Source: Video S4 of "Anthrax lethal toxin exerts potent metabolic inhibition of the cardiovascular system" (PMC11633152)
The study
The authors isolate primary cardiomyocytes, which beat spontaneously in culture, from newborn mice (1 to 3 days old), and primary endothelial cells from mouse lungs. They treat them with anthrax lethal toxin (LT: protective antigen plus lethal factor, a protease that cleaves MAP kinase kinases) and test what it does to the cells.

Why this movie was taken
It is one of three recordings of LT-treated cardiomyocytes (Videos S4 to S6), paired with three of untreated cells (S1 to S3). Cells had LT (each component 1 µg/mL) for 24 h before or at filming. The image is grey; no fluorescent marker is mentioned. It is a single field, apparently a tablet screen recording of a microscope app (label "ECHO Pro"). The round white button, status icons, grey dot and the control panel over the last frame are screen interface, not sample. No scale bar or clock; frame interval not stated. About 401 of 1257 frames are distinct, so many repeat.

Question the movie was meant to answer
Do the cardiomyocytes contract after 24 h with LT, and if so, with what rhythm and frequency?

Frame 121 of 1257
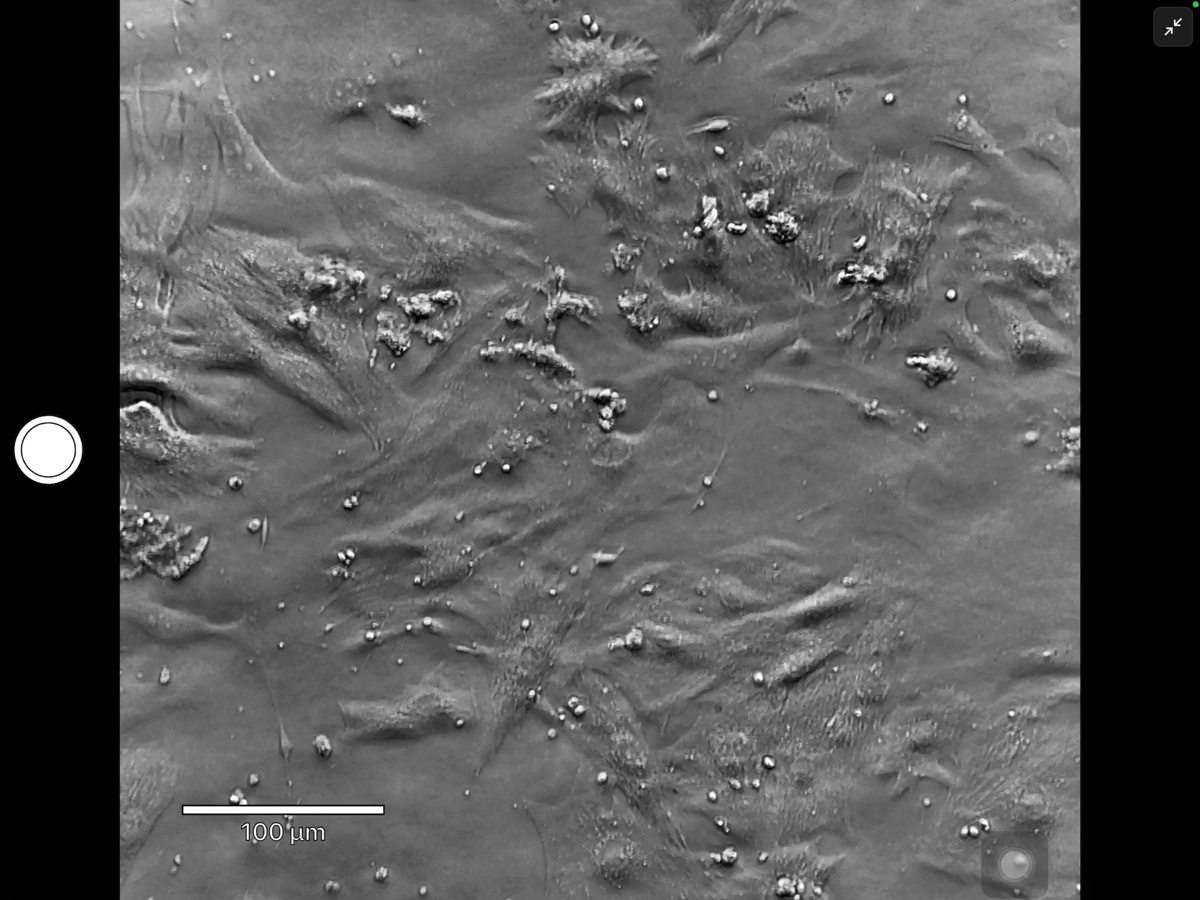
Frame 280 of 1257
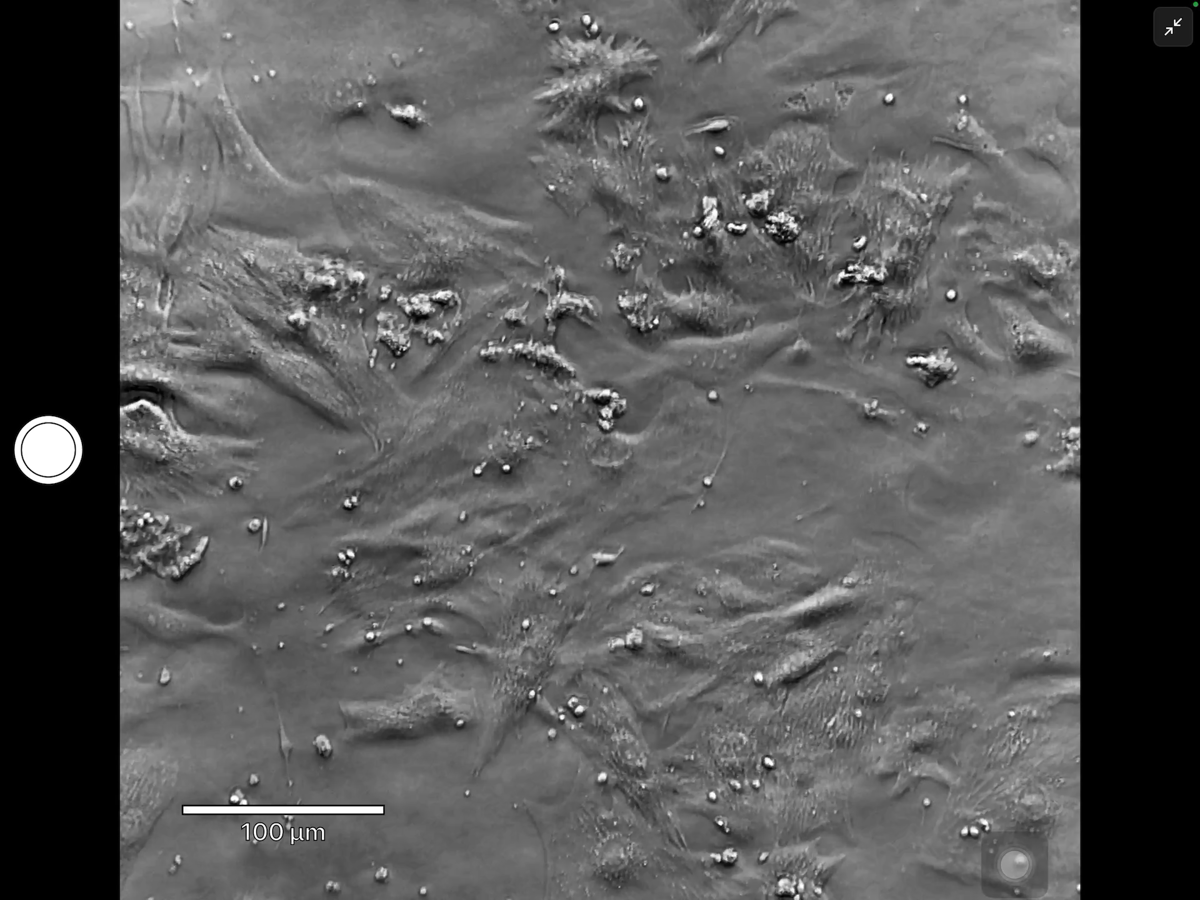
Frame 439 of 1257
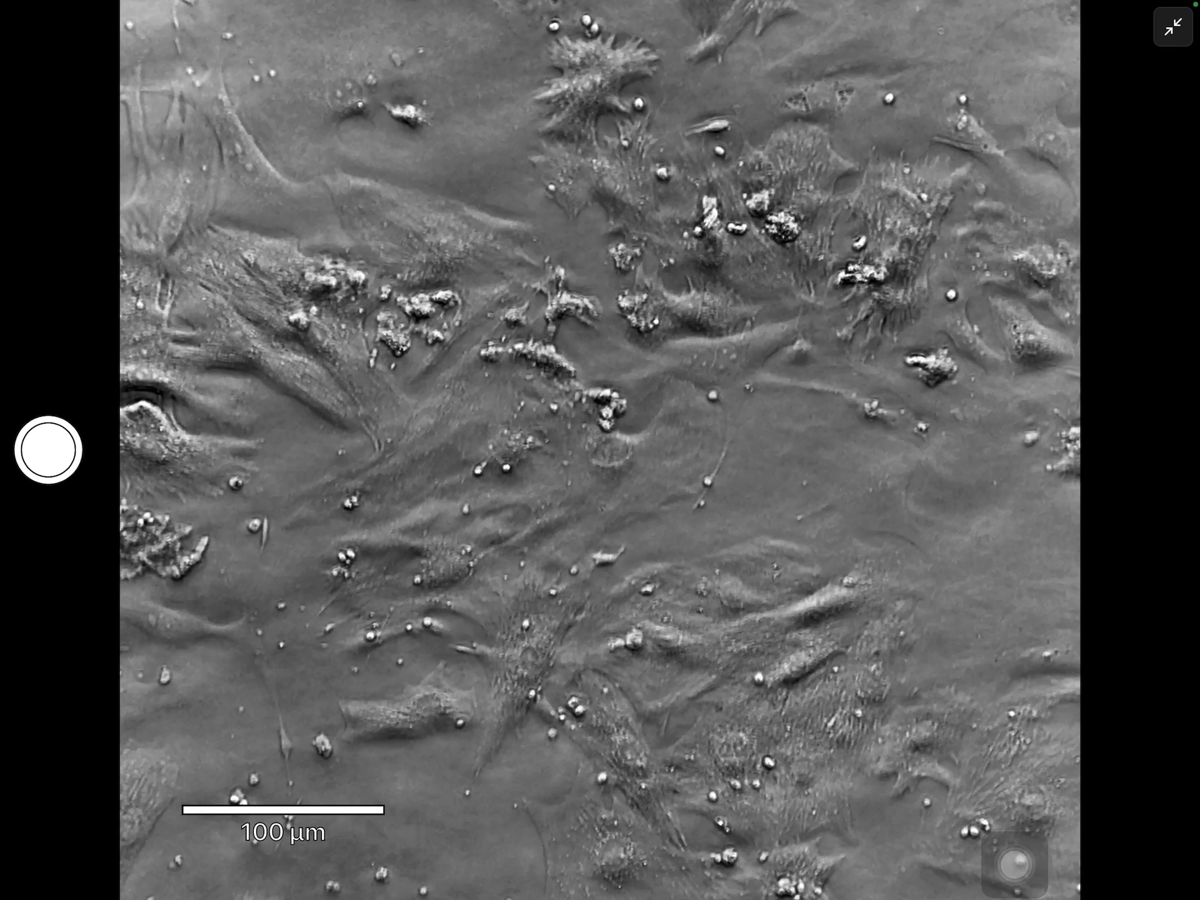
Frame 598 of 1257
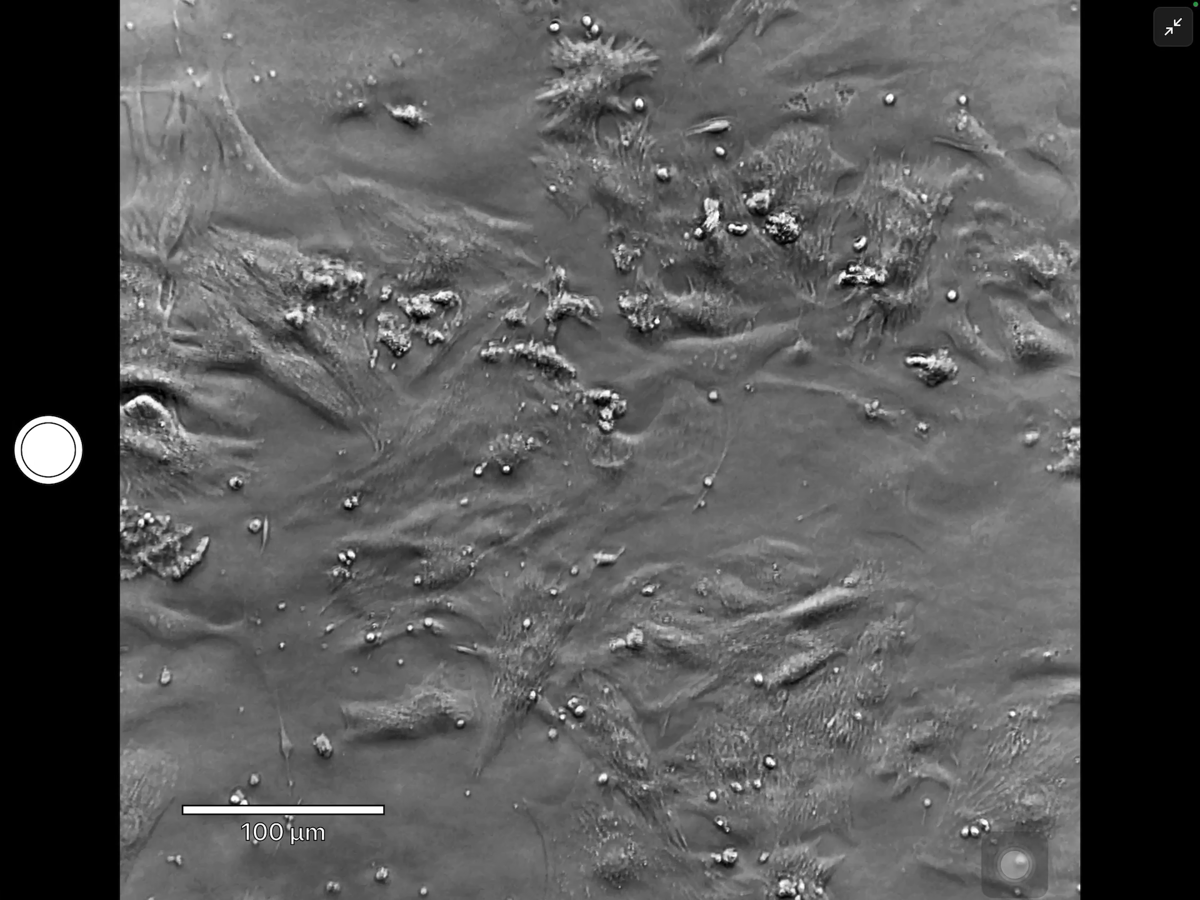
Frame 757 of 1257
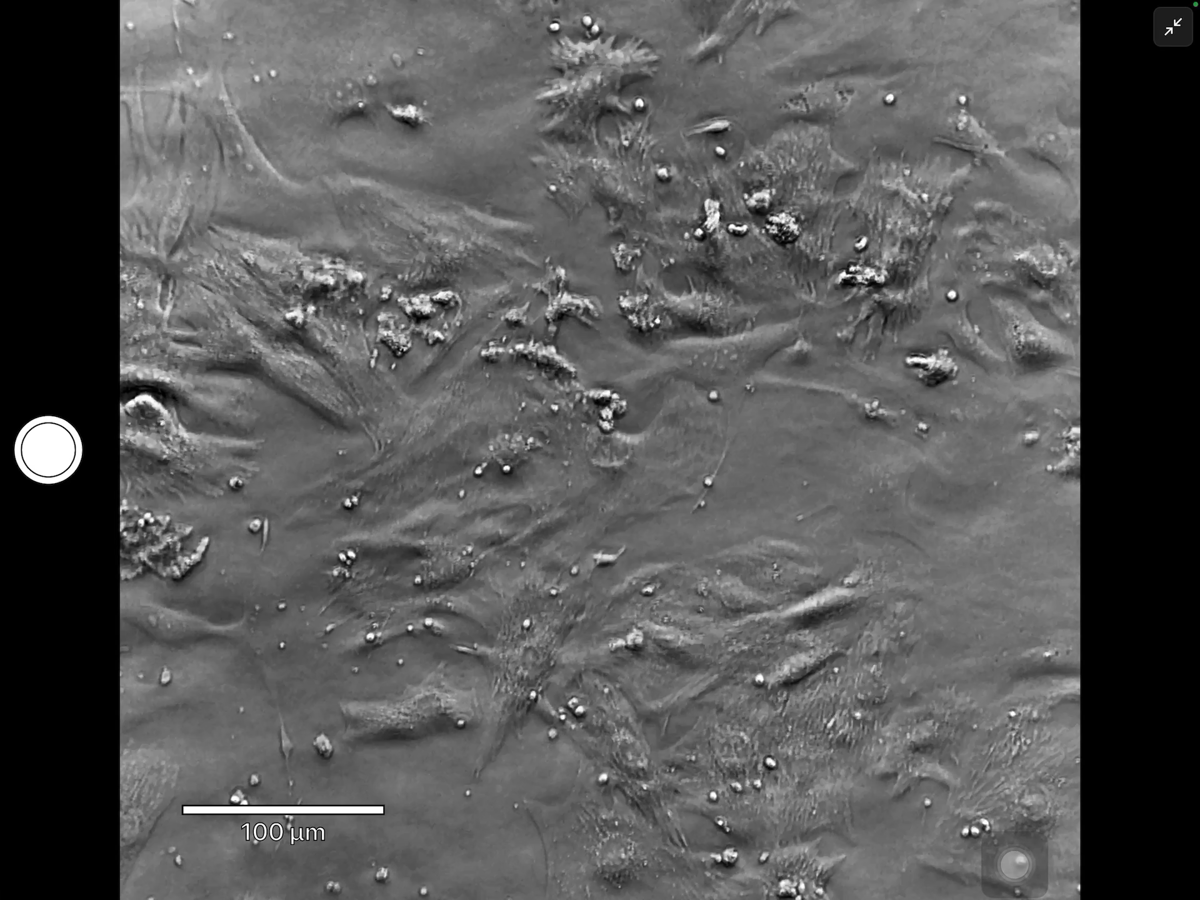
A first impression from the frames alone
Abrupt switch from near silence to a sustained run of full-strength beats. Seen: two coordinated beats (about frames 268 and 412), then about 100 frames without one, then at frame 517 a beat followed by one about every 11 frames until the view is lost. Beats before the switch are already about as large as the first beats of the run, so contractility does not ramp up. The coordinated intervals go from about 145 to about 105 to about 11 frames, a jump and not a smooth acceleration. Inference: the culture may be bistable between quiescent and firing states, with a pacemaker site near threshold or a conduction path that opens suddenly. The summary says the other two treated fields also start late and untreated fields do not, which makes this more than a quirk of one dish, but toxin as the cause is unproven.

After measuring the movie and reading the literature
Toxin-treated heart cells: silence, then sudden steady beating
In 3 of 3 films of toxin-treated mouse heart cells the field is nearly still for 4-7 s, gives two full-size beats, and then beats steadily to the end from about 9-12 s after the view opens, while 3 of 3 untreated fields beat steadily from the start; why this happens is untested.

What causes the switch cannot be tested in these films: there is no voltage or calcium signal, no pacing, no protease-dead control and no record of lamp or temperature. What can be tested is whether it happens, and it does.

Untreated cells beat about twice a second from the moment the view opens, in 3 of 3 films. In Video S4 the treated field is nearly still, contracts twice, and at frame 515-517 begins a run of 62 beats with no pause. The two early beats are nearly as large as the first run beat (5.2, 5.0, 5.9) and use the same cells (map correlation 0.93-0.94). S5 and S6 show the same order: stillness, two full beats, then 42 and 59 beats without a pause. No control has a gap above 0.67 s.

Some measurements count against a clean picture. The stillness in S4 includes small local twitches. One frame, 163, moves widely, but its pattern does not match a beat (r = 0.01). The start is not one step either: intervals shorten over the first five to eight beats in all three treated films, then lengthen slowly.

The frame clock is uneven: in all six films about 120 early frames are stretched, and control beats show the factor is two. In S4 this ends about 200 frames before the switch and cannot make a ninefold change. Position, focus and brightness do not jump at the switch.

At an inferred 30 frames per second the runs start 12.0, 8.7 and 11.8 s after the view opens. Evenly spread onsets would cluster this tightly about 1 time in 40, a post-hoc figure from three films. So a trigger tied to recording, or operator selection, remains a serious rival to spontaneous bursting, which I put at about half. Bistability is not shown, since no run ends; a pacemaker site or conduction path cannot be seen at this sampling.

The paper reports irregular, less frequent beating but not this sequence. By whole-film average only S5 (70/min) lies in its plotted range; S4 and S6 average 111 and 114/min, and their runs (166 and 180/min) exceed all three controls (107-131/min). In these two films the loss is in silence, not in slow beating; S5 also runs slower (86/min).

Pauses between bursts are known in untreated rat monolayers (PMC4452796), so this is a new case of a known kind. With three fields per arm and unknown dishes, the toxin's role is untested.

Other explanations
1) Trigger linked to recording (light or warming when live view resumes, handling): about 35%. For: clustered onsets; view restarts from black and overexposed. Against: no evidence the lamp went off; no brightness or position jump at onset; controls look unaffected. Not testable here.
2) Operator selection of silent fields or of clips that later beat: about 10% alone; may add to either reading. It does not explain why 3 of 3 controls never pause.
3) Dish or batch difference (cooler, older, sparser) rather than toxin, as cause of the group difference: about 25% (overlaps with the others). Not testable: dish identity and order are not given.
4) Screen clock, cut or dropped frames as cause of the switch: below 3%. The stretch is twofold and ends about 200 frames earlier.
5) Gradual recovery of contractility: rejected, 3 of 3 have full-size early beats.

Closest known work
Nearest opened: PMC4452796. Untreated neonatal rat monolayers: pauses over 3 s in 5-24% of samples, and 'occasional pauses between bursts of faster beats' on soft PDMS, in 30 s videos. Same kind of pattern; no toxin, other species, linked to substrate.
PMC9541716 (opened): murine cultures with irregular intervals, short-interval runs and one 6.07 s pause; no silence-to-run switch in the passage read.
PMC11633152 (source, opened): same films, 'irregular' only.
PMC2954163 (opened by keyword): LT lowers contraction and calcium handling in mouse cardiomyocytes paced at 0.5 Hz; silent on spontaneous rhythm.
PMC12440023 (opened by keyword): trametinib cardiotoxicity; no beating pattern found.
PMC21500 (Bub 1998, bursting calcium rotors, cited by PMC4452796): not readable here, a lead only.
Left as new: the same sequence in 3 of 3 LT films, and run rates above control in 2 of 3.

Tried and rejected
Whole-frame differencing is dominated by compression cycles, so tile displacement was used; the same measure finds regular beats in 3 of 3 controls. Simple peak picking missed S4 run beats and its S4 interval spread is invalid; replaced by periodogram and upsampled component, where the S4 spread (CV 0.13) still includes sampling error. My earlier statement that runs are fastest at their very start was wrong: a check shows a speed-up over 5-8 beats first. Earlier 'two or three' isolated beats is two in each film (in S5 a pair 0.8 s apart). Slowing in early control footage is a clock stretch, not biology. Propagation order unresolved. No file timestamps. Searches for MEK-inhibitor or light-triggered bursting gave no match.

